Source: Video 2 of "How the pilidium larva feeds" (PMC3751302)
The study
The authors film lab-reared pilidium larvae of the nemertean worm Micrura alaskensis, held in place among small planktonic algae, to work out how this larva feeds. They combine real-time and high-speed video with confocal and electron microscopy.

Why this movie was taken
It is part of the basic low-magnification description, at real-time speed. One live, unstained larva (the study used larvae two to four weeks old) is held at its apical end by suction on a fire-polished glass capillary, seen at the right. The view is frontal, looking along the slot between the two lateral lappets, which point left, away from the capillary. The small bright dots in the surrounding seawater are algal cells (the cryptomonad Rhodomonas, the usual food). Colours are natural, with no fluorescent marker. Single panel, colour CCD camera on a stereomicroscope. No clock or scale bar is visible in the frames supplied; many frames in the file are duplicates.

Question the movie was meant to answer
What do the larva's lappets and body do when algal cells are around it, and what happens to cells that come near?

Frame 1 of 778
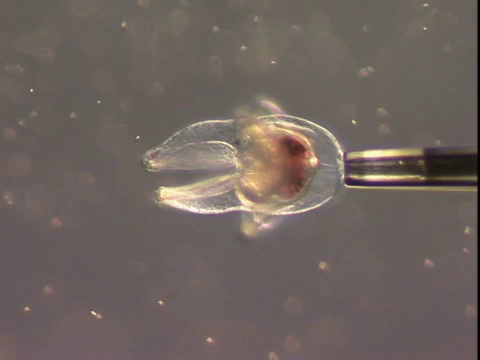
The pilidium is a helmet-shaped swimming larva, a thin epithelium stretched over clear, gel-filled blastocoel, with two lateral lappets hanging beside the route to its mouth. In pilidia generally, a band of long cilia along the lobe and lappet margins drives the swimming and feeding current, while muscles reshape the body. The gut is blind, so captured algae are digested in the stomach and there is no anus. Held at its apex, this larva cannot swim away, so its current should keep bringing *Rhodomonas* cells past it; the test is whether the lappets and body respond when one comes near.

For now the larva appears relaxed and open: the lappets are apart with a clear slot between them, and no algal cell is recognisable inside. Their free edges end in dense tips, probably thickened ciliated band, though individual cilia are not resolved. The dark pigmented mass in the apical half of the gut is probably stomach holding digested *Rhodomonas*, suggesting that this animal has been feeding. A fine strand running from the gut to the held apex is probably the apical muscle. The blurred projections on either flank lie out of focus and may be parts of the anterior or posterior lobes. A single frame cannot show the current or any response yet.

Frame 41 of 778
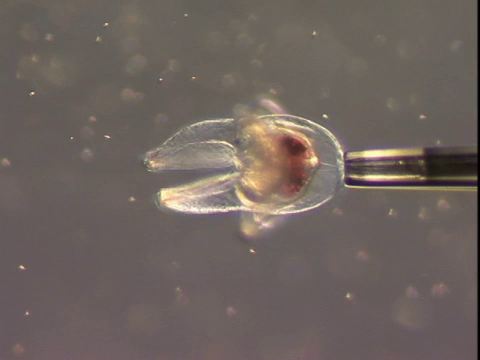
The held larva is working as a pump: its cilia, too small to resolve here, are probably driving water from the apical side toward the free ends of the lappets and out beyond them. Algae beyond the lappets travel away from the apex, and one nearly in line with the slot moves faster than those farther to the side, as expected if the larva makes the flow. A free pilidium would turn this thrust into swimming apex first; the pipette leaves only the moving water. Some algal swimming or background drift may add to it, but the shared direction makes swimming alone unlikely.

The body keeps its relaxed shape while these cells pass, and none is seen entering the slot or being stopped at a margin. So passing algae need not provoke a response. Over the last few frames one alga sweeps down the outer flank of one lappet, rounds its tip and lies just beyond it, and in that last frame the same lappet looks slightly broader at its tip. This could be the first trace of a muscular adjustment to that cell, but contact is not resolved and the change is too small to call a capture movement.

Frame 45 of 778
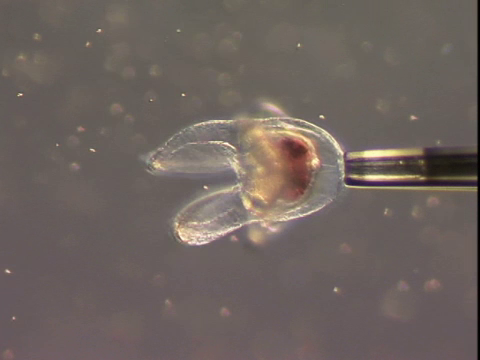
The pilidium has begun what looks like a capture: one lappet swings sharply away from its partner and balloons into a broad paddle, widening the slot, while the other lappet tilts outward only slightly, by about a tenth of its length. A flare this large within a few video frames points to muscle, probably contracting on the outer side and bending the soft, gel-filled lappet at its narrowed base. By the end the lappet has partly swung back and narrowed, and its partner has returned, though the slot stays wide.

A cell appears along the flaring lappet's inner edge, then moves deeper toward the mouth region while neighbouring algae still drift away from the apex. It is probably the alga that had just rounded this lappet's tip before the flare. Its inward path suggests that the expanding slot draws in water, perhaps with help from cilia, and overrides the outward current locally. Whether touch triggered the flare is unclear, and swallowing is not yet shown. The earlier hint of tip broadening may have been the start of this movement.

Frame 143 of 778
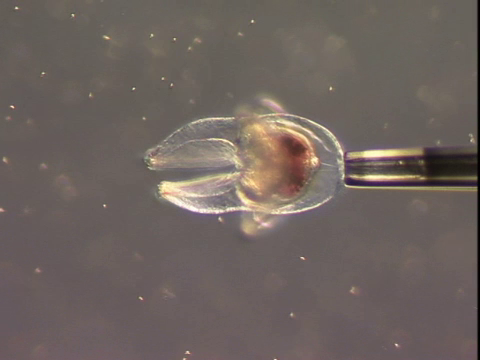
The pilidium follows its flare by shutting the slot: the flared lappet swings back within about 16 frames, until its inner edge lies close beside its partner. The partner takes part, drawing its tip back by about an eighth of its length and leaning inward before it recovers. The flared lappet does not simply spring back to rest. It is shortened, its tip hooked inward and its wall folded, which suggests that muscles along the margin and in the wall are pulling against the gel.

Recovery is much slower. Over the next 80 or so frames the lappet lengthens and straightens and the slot gradually reopens, as expected if the muscles relax and the elastic gel restores the shape.

The closure seems to trap a cell. The alga drawn in by the flare moves deeper until it is lost behind the lappet margin near its base. About ten frames later a small elongated particle shows through the closed lappet close to that spot, and it stays there for some 60 frames, turning and wandering slowly while algae outside stream past. It then slips toward the lappet's base beside the mouth and disappears. It is probably the same alga, held in the enclosed space and then passed toward the mouth, probably by cilia. The link across the gap and the final swallowing are not directly seen.

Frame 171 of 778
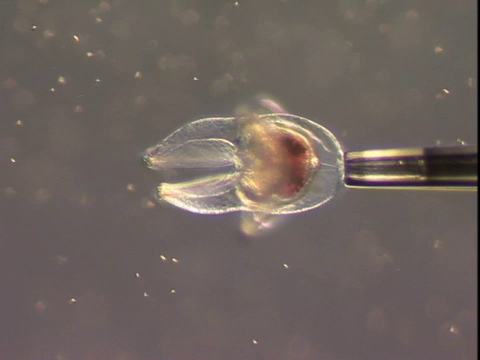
The pilidium is back in its resting pose and simply pumping. Both lappets hold their shape and the slot stays open, so recovery from the capture-like movement looks complete, and no new contraction has begun.

The algae now show the shape of the current more clearly. Water on either flank is drawn in toward the body rather than running straight along it. Cells beside one lappet sweep down toward its tip, then turn sharply and leave along the larva's axis, away from the apex. Those near the lappets cover several times the distance of cells farther out, which supports a flow driven by the larva, probably by cilia along the lappet and lobe margins. Fast water leaving the tips would entrain slower water from the sides.

This brings many cells close to the tips, but the ones I can follow stay outside the slot. One, possibly a pair, skims a lappet tip without provoking a flare, so closeness alone does not seem enough to trigger the response.

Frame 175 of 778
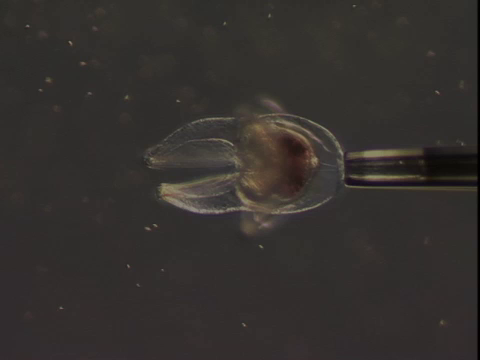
The larva keeps pumping without any muscular response: both lappets hold their resting outline, the slot stays open and no alga is seen entering it. The whole scene dims, capillary and seawater included, so the darker stomach is not a change in its contents. This is probably an edited fade, and what follows may not be continuous in time.

The algae still report the current. Cells on both flanks converge on the larva's axis while drifting away from the apex, which fits water being drawn in from all around to replace what the cilia push out past the lappet tips. In a pair approaching one lappet, the trailing cell closes on its neighbour and ends up nearer the body. That could reflect faster flow close to the larva, although the algae's own swimming may contribute. The cells just beyond the lappet tips are swept away from the apex much faster, again without a flare.

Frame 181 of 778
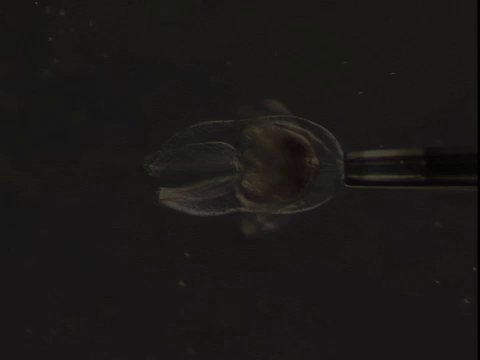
The pilidium is still pumping at rest up to the fade. Algae on both flanks keep converging on its axis as they drift away from the apex, and those near the lappets cover two to three times the distance of cells farther out. In the pair approaching one lappet, the trailing cell has now drawn level with its neighbour and lies nearer the lappet, which again fits faster flow close to the body. Neither lappet reacts.

The recording then changes to another clip, so the completely different set of algae is not something the current did. It appears to be the same larva, still gripped at its apex, with the same dark stomach contents. Both lappets are extended and the slot is open and clear. One lappet rests slightly farther out with a blunter tip, probably small variation in muscle tone or viewing angle across the cut. How much time was skipped is unknown, so this is best treated as a fresh starting point, without evidence yet of current or capture.

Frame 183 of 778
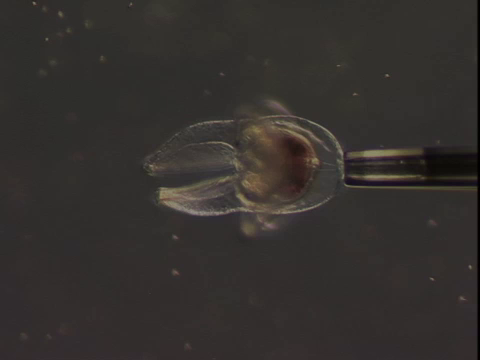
The larva is pumping in this clip too, so the current is not peculiar to the first sequence. Algae on both flanks drift away from the apex and converge on the body axis, as expected if cilia push water out past the lappets and surrounding water moves in to replace it. Of two cells off the side of one lappet, the nearer moves almost twice as far as its neighbour and about three times as far as cells out beside the capillary. This gradient again points to the larva as the source of the flow, though the algae's own swimming may add some scatter.

The muscles appear quiet: both lappets keep their outline, the slot stays open and no alga is recognisable inside it. The stomach looks lighter only because the clip is fading in. The nearer cell is now heading toward a lappet tip, but neither lappet has responded to its approach.

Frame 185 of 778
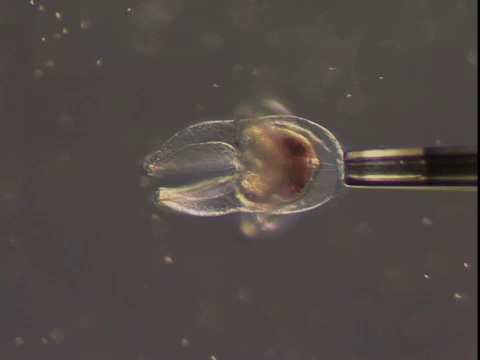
The larva's current is now carrying an alga to the edge of one lappet, and it speeds up as it gets there. The nearer of the two cells off that lappet has swept inward and away from the apex to lie just outside the lappet's free tip. It covers about twice the distance of its neighbour and roughly five times that of cells out beside the capillary, a steeper difference than before. The flow is therefore strongest close to the lappet, as expected if margin cilia drive it; a *Rhodomonas* cell's own swimming would be unlikely to produce the same inward pattern in both cells.

A second, blurred speck, probably an alga out of focus, now lies just beyond the other lappet's tip, near the slot entrance. Where it came from is unclear, and it has not visibly entered.

Neither lappet has changed its outline, so the muscles have not yet visibly responded to either cell. The stomach looks brighter because the fade-in continues.

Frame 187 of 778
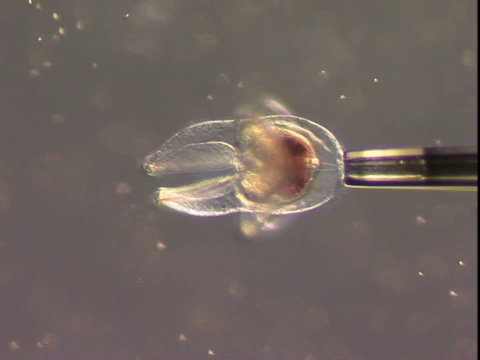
The larva's current sweeps food past the lappets without a capture. The alga that had reached the edge of one lappet has left that spot, and so has the blurred speck near the slot entrance. A soft-looking cell now lies beyond the tips, near the larva's axis, most likely the blurred speck, and a fainter one lies beside it, about where the alga would be after rounding the lappet. Both positions fit the outward stream that margin cilia probably drive, and no alga is recognisable inside the open slot.

The neighbouring alga follows the same inward course toward that lappet's tip, moving two to three times as far as cells beside the capillary. On the opposite flank, another cell is drawn mainly inward toward the body, so both sides feed the current.

Both lappets keep their outlines, so the muscles show no response. This again suggests that nearness alone is not enough; contact, or a particular place along the margin, may be needed.

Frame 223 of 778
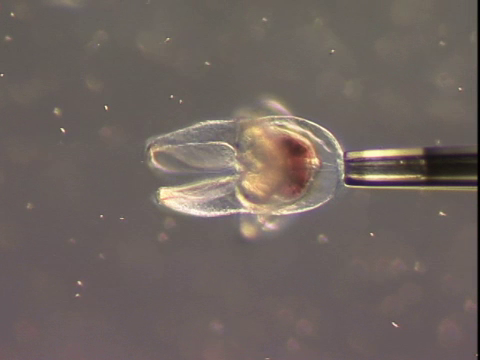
The pilidium's muscles have switched from quiet to active in one lappet. Both lappets hold their resting shape until the last frame or two, when one tip swings outward and blunts and its margin opens into a rounded cup, widening the slot entrance. The partner has not moved, so at this moment control appears local to one lappet. Muscles probably bend the soft, gel-filled wall, as in the first flare, and because the lappet was still at rest one step earlier this is the opening stage.

A faint particle may be the trigger: it follows the current down this lappet's outer flank and lies just off the tip as the lappet changes shape. It is too small to identify as *Rhodomonas* or to show contact, and nothing is recognisable inside the slot, so capture is unproven. Meanwhile a clearer alga is drawn in toward the axis, then turns away from the apex beyond the tips before any flare, showing the current was running first.

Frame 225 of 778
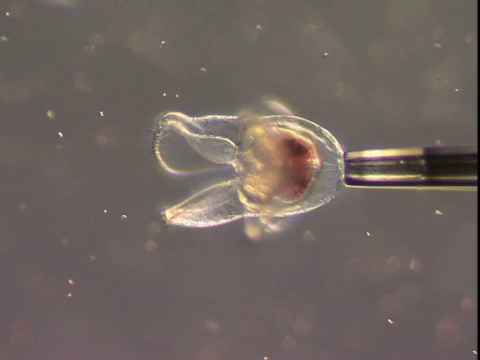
The pilidium's flare now becomes a whole-body expansion. Within one frame step, the reacting lappet's tip folds outward and its margin bows into a wide, thin-walled cup, while the partner swings outward too. Both tips also draw back slightly toward the apex, as expected if muscles rapidly bend the soft, gel-filled walls. The last note's suggestion of purely local control is therefore too strong: the lappets are coordinated, though one deforms much more.

The flare appears to draw water inward. Two algae just beyond and to the side of the partner's tip shift back toward the apex, while most others still drift away from it. Two cells beside the cup are instead displaced outward, probably pushed by its swinging wall. This strengthens the idea that the enlarging space between the lappets draws in water and briefly overrides the ciliary outflow. The open shape then holds into the last frame, possibly a duplicate. No alga is recognisable inside, so the trigger and capture remain unproven.

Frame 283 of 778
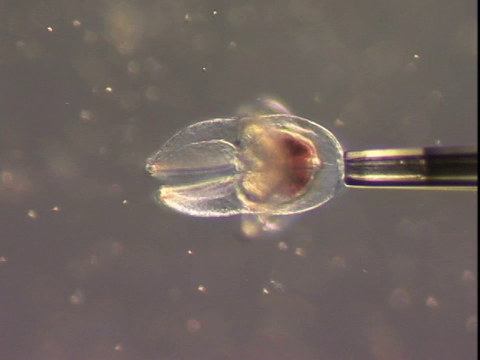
The pilidium ends its flare quickly and then recovers slowly, the same two-speed pattern as in the first clip. Within about ten frames the cup collapses and both lappets swing inward to lie nearly parallel, leaving a narrow slot. The partner again joins in, so closure as well as opening involves both sides. Just after closing, the lappets are short and rounded. They then lengthen, mostly over the next 20 frames, and regain their pointed tips while the slot stays narrow. Marginal muscles probably pull the lappets shut, with the elastic gel restoring their length as those muscles relax.

Closing should trap anything the flare drew in, but here the nearest food escapes. The two cells pushed aside by the opening cup come to lie against its tip as it closes, stay outside the slot and travel off together, away from the apex. No alga is recognisable between the lappets during recovery, so this flare probably caught nothing. Algae elsewhere continue away from the apex, consistent with the cilia still pumping. At the very end one alga skims the tip of the other lappet and moves on, with no response yet.

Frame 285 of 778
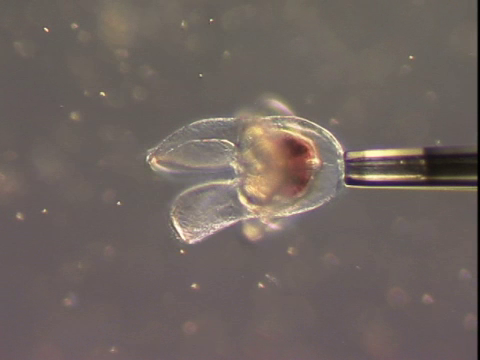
The pilidium flares again before its slot has reopened fully, so its muscles can fire again soon after a closure. Within a single frame step, one lappet swings outward at its base and spreads from a narrow, folded blade into a broad paddle. Its tip draws back toward the apex, as expected if muscles bend the gel-filled wall. The partner only tilts slightly outward and bows its inner margin, so the two sides can share a response very unequally.

The flare probably opposes the ciliary outflow. Most algae still drift away from the apex, but the cell nearest the lappet tips moves only about half as far as cells farther downstream, the reverse of the gradient during quiet pumping. This fits water being drawn into the widening slot, though one cell is weak evidence.

That slowed cell had just skimmed the tip of the very lappet that now flares, which makes it a better candidate trigger than a second alga that is still approaching this lappet's outer side and ends just off its tip. Contact is not visible for either. With none recognisable inside the slot, both trigger and capture remain unproven.

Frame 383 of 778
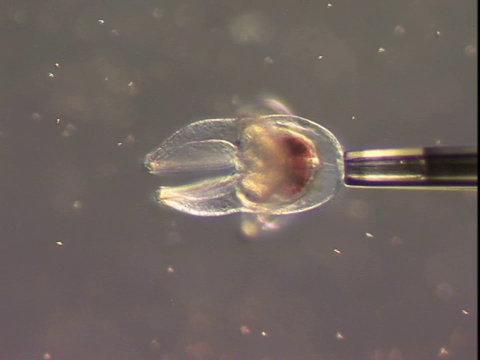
The pilidium's third flare ends quickly, and its muscles then fall quiet. Within 16 frames the broad paddle has swung back and narrowed into a pointed blade, while the partner's bowed margin has straightened. On the way both lappets are briefly shortened, by about a tenth of their length, a milder version of the short, rounded stage after the earlier flares. Over the next 17 or so frames they lengthen again and settle, then hold still. The muscular response may therefore vary in strength, with the elastic gel doing much of this recovery.

This flare draws cells in but does not keep them. As the slot gapes, two out-of-focus algae appear between the lappets; within about ten frames, before the slot has narrowed, the clearer one drifts back out past the reacting lappet's tip and the fainter one is lost near the entrance. Suction alone is therefore not capture: the slot has to close around the cell in time.

During the quiet period, a speck appears at the reacting lappet's tip and later an alga lies close to its outer flank. Each soon moves on and no sustained flare follows, again suggesting that nearness alone is a poor trigger. No alga is seen held between the lappets and the stomach looks unchanged, so this flare probably caught nothing.

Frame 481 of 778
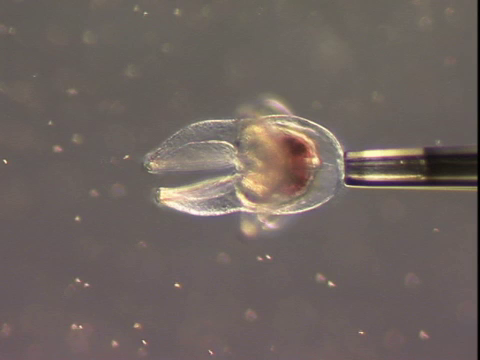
The pilidium pumps through nearly 100 frames without a flare, but its muscles are not completely silent. About three quarters of the way through, one lappet twitches: a fold brightens across its inner wall near the base and its margin draws slightly away from the partner, and within about six frames it is back at rest while the partner stays still. A small alga lay just off that lappet's tip immediately before, so this may be a weak, local response that stopped short of a flare, or a spontaneous contraction. Otherwise both lappets hold their outline, so recovery from the third flare is complete, and this pose is probably the present resting tone, set by elastic gel and lightly active muscle.

The ciliary current, by contrast, does not pause. In one group of three algae beyond the lappets, all drift away from the apex and lean in toward the axis, and the one nearest the axis travels roughly 40% farther, again placing the source of flow at the larva.

Food keeps coming within reach: algae repeatedly lie just outside the slot entrance or just off a lappet tip and are then carried away. Most of these visits bring no visible movement, so even an alga at the slot entrance is apparently not a sufficient trigger. The stomach is unchanged, and no capture is seen.

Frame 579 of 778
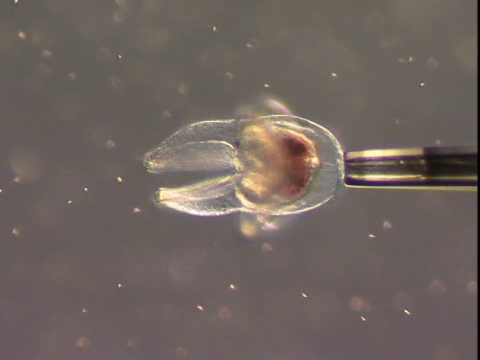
The pilidium starts a flare in this interval but does not complete it. About a quarter of the way through, one lappet's tip blunts and swings outward and its margin opens into a shallow cup within one frame step; instead of growing into a full flare, it folds back over the next six to eight frames. The partner does not move. This shape closely matches the opening stage of the second flare, so the muscular programme seems able to stop partway, as if a further stimulus were needed to recruit both lappets. Two algae were passing off the tip of the cupping lappet at that moment and another was rounding its partner's tip; none is seen drawn in, and which one mattered, if any, is unclear.

For the rest of the interval both lappets keep the same outline and slot width. Full flares are thus unevenly spaced: the second and third came within about 60 frames of each other, and none has followed for nearly 300, though partial movements did.

Lack of passing food does not explain this. Algae keep approaching both flanks, and near the end one skims the tip of the lappet that had cupped, then moves to just beyond the slot without a response so far. Effective contact may be missing, or the larva may be less responsive; these frames cannot separate the two. No alga is seen inside the slot, so no capture is evident.

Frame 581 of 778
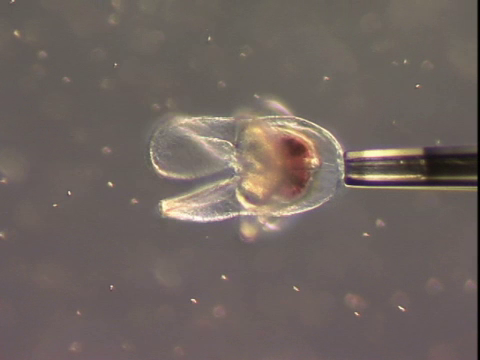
The pilidium now makes its fourth full flare, so its muscles had not lost the ability to respond. Within one frame step, one lappet turns from a pointed blade into a broad, rounded cup with a fold running from its outer corner toward the mouth. Muscles probably bend and twist the soft, gel-filled wall, turning its free margin partly toward us. The partner keeps its pointed shape but swings outward, which widens the slot and again shows the two lappets acting together, though unequally.

The cupped lappet probably encloses extra water, briefly countering the ciliary outflow. Two algae just beyond the tips cover less than half the distance of two farther downstream. This repeats the lag near the slot seen in the third flare, now in two cells. One of the two lagging cells had skimmed the tip of the lappet that now cups only a few frames earlier, which makes it a possible trigger, but contact was not visible and it had already moved off. None visibly enters the slot, so capture remains unproven.

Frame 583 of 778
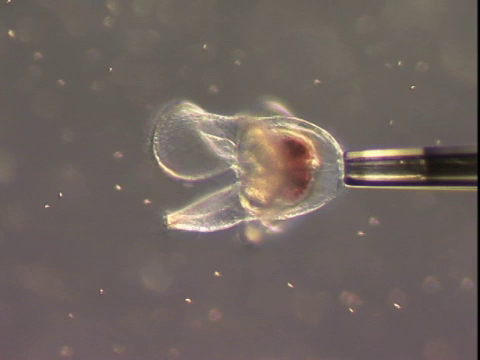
The pilidium is still enlarging its flare, which now clearly draws water back toward the larva. Both lappets swing farther outward: the cupped one raises its outer corner and bows more strongly, while the partner stays pointed but tilts away, widening the slot. Muscles probably bend the soft, gel-filled walls on both sides, enlarging the space in front of the mouth.

Three algae just beyond the lappets, merely lagging or drifting away before, appear to move toward the apex. Two others only slightly farther out continue away, and cells along the flanks keep converging on the axis as they drift away. The reversal is therefore local, as expected if expansion sucks water in against a persisting ciliary outflow. This is the strongest evidence yet for suction, now in several cells.

A faint, blurred speck also appears in the slot beside the cup's inner margin. It could be an out-of-focus alga drawn in, but its origin is unclear and swallowing is not shown.

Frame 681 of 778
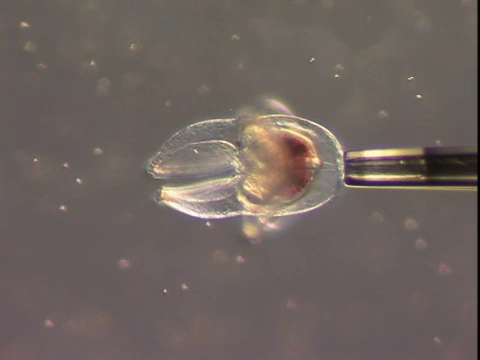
The pilidium captures algae in this interval. The cup stays wide for about 12 more frames while water keeps moving in: one alga comes to lie inside the cupped lappet, another passes its margin into the slot, and two more reach the slot entrance but drift out again. The cupped lappet then folds back, short and rounded, the partner's tip draws toward the apex, and by about 33 frames after the interval began the slot is nearly shut. Muscles along the margins and in the walls probably shorten both lappets, then bring them together. Length returns mostly over the next 16 to 30 frames, as expected if the muscles relax and the gel recoils, while the slot stays narrow.

The two enclosed algae stay between the lappets. One wanders over the inner face of the cupped lappet, turns along its upper edge and slides to the lappet's base beside the mouth, where it disappears about 44 frames into the interval. The other rests against the partner's margin, crosses to the opposite lappet as the slot shuts, and remains there to the end, first drifting toward the tip and then back, while algae outside are swept past much faster. The closed lappets thus act as a holding chamber, with cilia probably moving cells toward the mouth. Swallowing of the first cell is likely but happens out of sight.

The fold beside the mouth region stands out as the body shortens; it was there before the flare, so it is a lasting structure, perhaps a juvenile rudiment or part of the gut. The stomach looks unchanged.

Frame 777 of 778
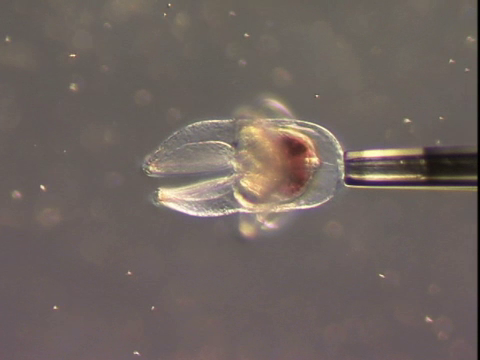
The pilidium delivers its second captured alga toward the mouth and then returns to quiet pumping until the movie ends. The cell held over the lappet slides along the lappet's inner face toward its base, on nearly the same path as the first, and within about 14 frames it disappears beside the mouth. It moves toward the apex, opposite to the free algae outside, so it is being carried inside the space between the lappets, probably by cilia there. Like the first cell it was probably swallowed, since it is not seen to leave, but the passage into the stomach is hidden and the stomach looks no different.

Meanwhile both lappets extend slightly farther from the apex and the slot gradually widens, while the body around the gut becomes a little slimmer. Lengthening with narrowing is what a nearly constant volume of gel would produce as muscles relax, so recovery probably combines elastic recoil with fluid-like redistribution.

Other algae later lie just off the lappet tips or beyond the slot without provoking a visible flare. The capture cycle has thus run its course: flare, closure around the cells, slow transport to the mouth, and a return to pumping, with the trigger still unproven.

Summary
The tethered pilidium works as a continuous pump with an intermittent muscular mouth-trap. Cilia, unresolved here but probably along the lappet and lobe margins, draw water in from both flanks and drive it past the lappet tips, away from the apex. Algae follow this path in both clips, generally moving fastest near the lappets. Four times the larva made a full flare: at about frames 41–45, then, after the cut through black at about 179, at 223–225, 283–285 and 579–583. Muscles probably bend the gel-filled lappets into broad paddles or cups, widening the slot and drawing water inward. Closure is quick, roughly 10–35 frames, and both lappets shorten. Re-lengthening and reopening are usually slower, taking tens of frames, probably through muscle relaxation and elastic recoil. Cells enclosed by a flare are held between the lappets and moved to the mouth region over some 40–110 frames. Between about 320 and 579 there was no full flare, but one lappet twitched at about 457 and made an aborted flare at 505–511. By 777 the larva was back near its resting shape. Frame numbers are used because no clock is visible and many frames are duplicates.

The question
The movie answers most of this. The lappet behaviour is clear: quiet pumping (41, 171, 383–481), sudden and often unequal flaring of both lappets (45, 225, 285, 581–583), then closure and recovery (143, 283, 681–777). Most nearby cells are swept past the tips and away. During flares some are pulled inward, and their fates differ. In the fourth flare two algae are enclosed, held between the closed lappets and followed to the lappet base beside the mouth, where they vanish at about 627 and 695. In the first flare a cell drawn in at 43–47 is probably the one seen held at 61–119 before it vanishes in the same region. In the third flare two cells enter the slot but are not retained, and at least one is seen to leave; in the second, two cells near the cup escape. Swallowing is therefore likely for two or three cells, though entry into the stomach is hidden. Contact is never resolved, so the trigger remains unknown.

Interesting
1. Flow reverses only near the slot at 583, while algae slightly farther out still leave. Lappet expansion may create suction without the cilia stopping. I am fairly confident of the local reversal, less so of continued beating at the margins. High-speed particle tracking with cilia in focus would test it.

2. In at least three of the four full flares, an alga had just passed within about a quarter of a lappet length of the tip of the lappet that flared most. But algae come that close to a given tip in roughly a third to a half of quiet stretches of similar length, usually without effect, so with four events this is only suggestive. In another pilidium species, sensory cells project a collared cilium into the marginal ciliary band [PMC3670813], which would suit detection by touch. Touching defined sites with algae or inert beads, in fed and starved larvae, would test it.

3. Capture depends on what happens after suction. The fourth flare stayed open longest and kept two cells; the third drew cells in but closed too late to keep them, and the movement at 505 stopped at the opening stage with one lappet. The response may be graded, with the second lappet recruited only when stimulation continues. The observations are firm, the mechanism is a guess. Calcium imaging of lappet muscles, or cutting nerves between the lappets, could test it.

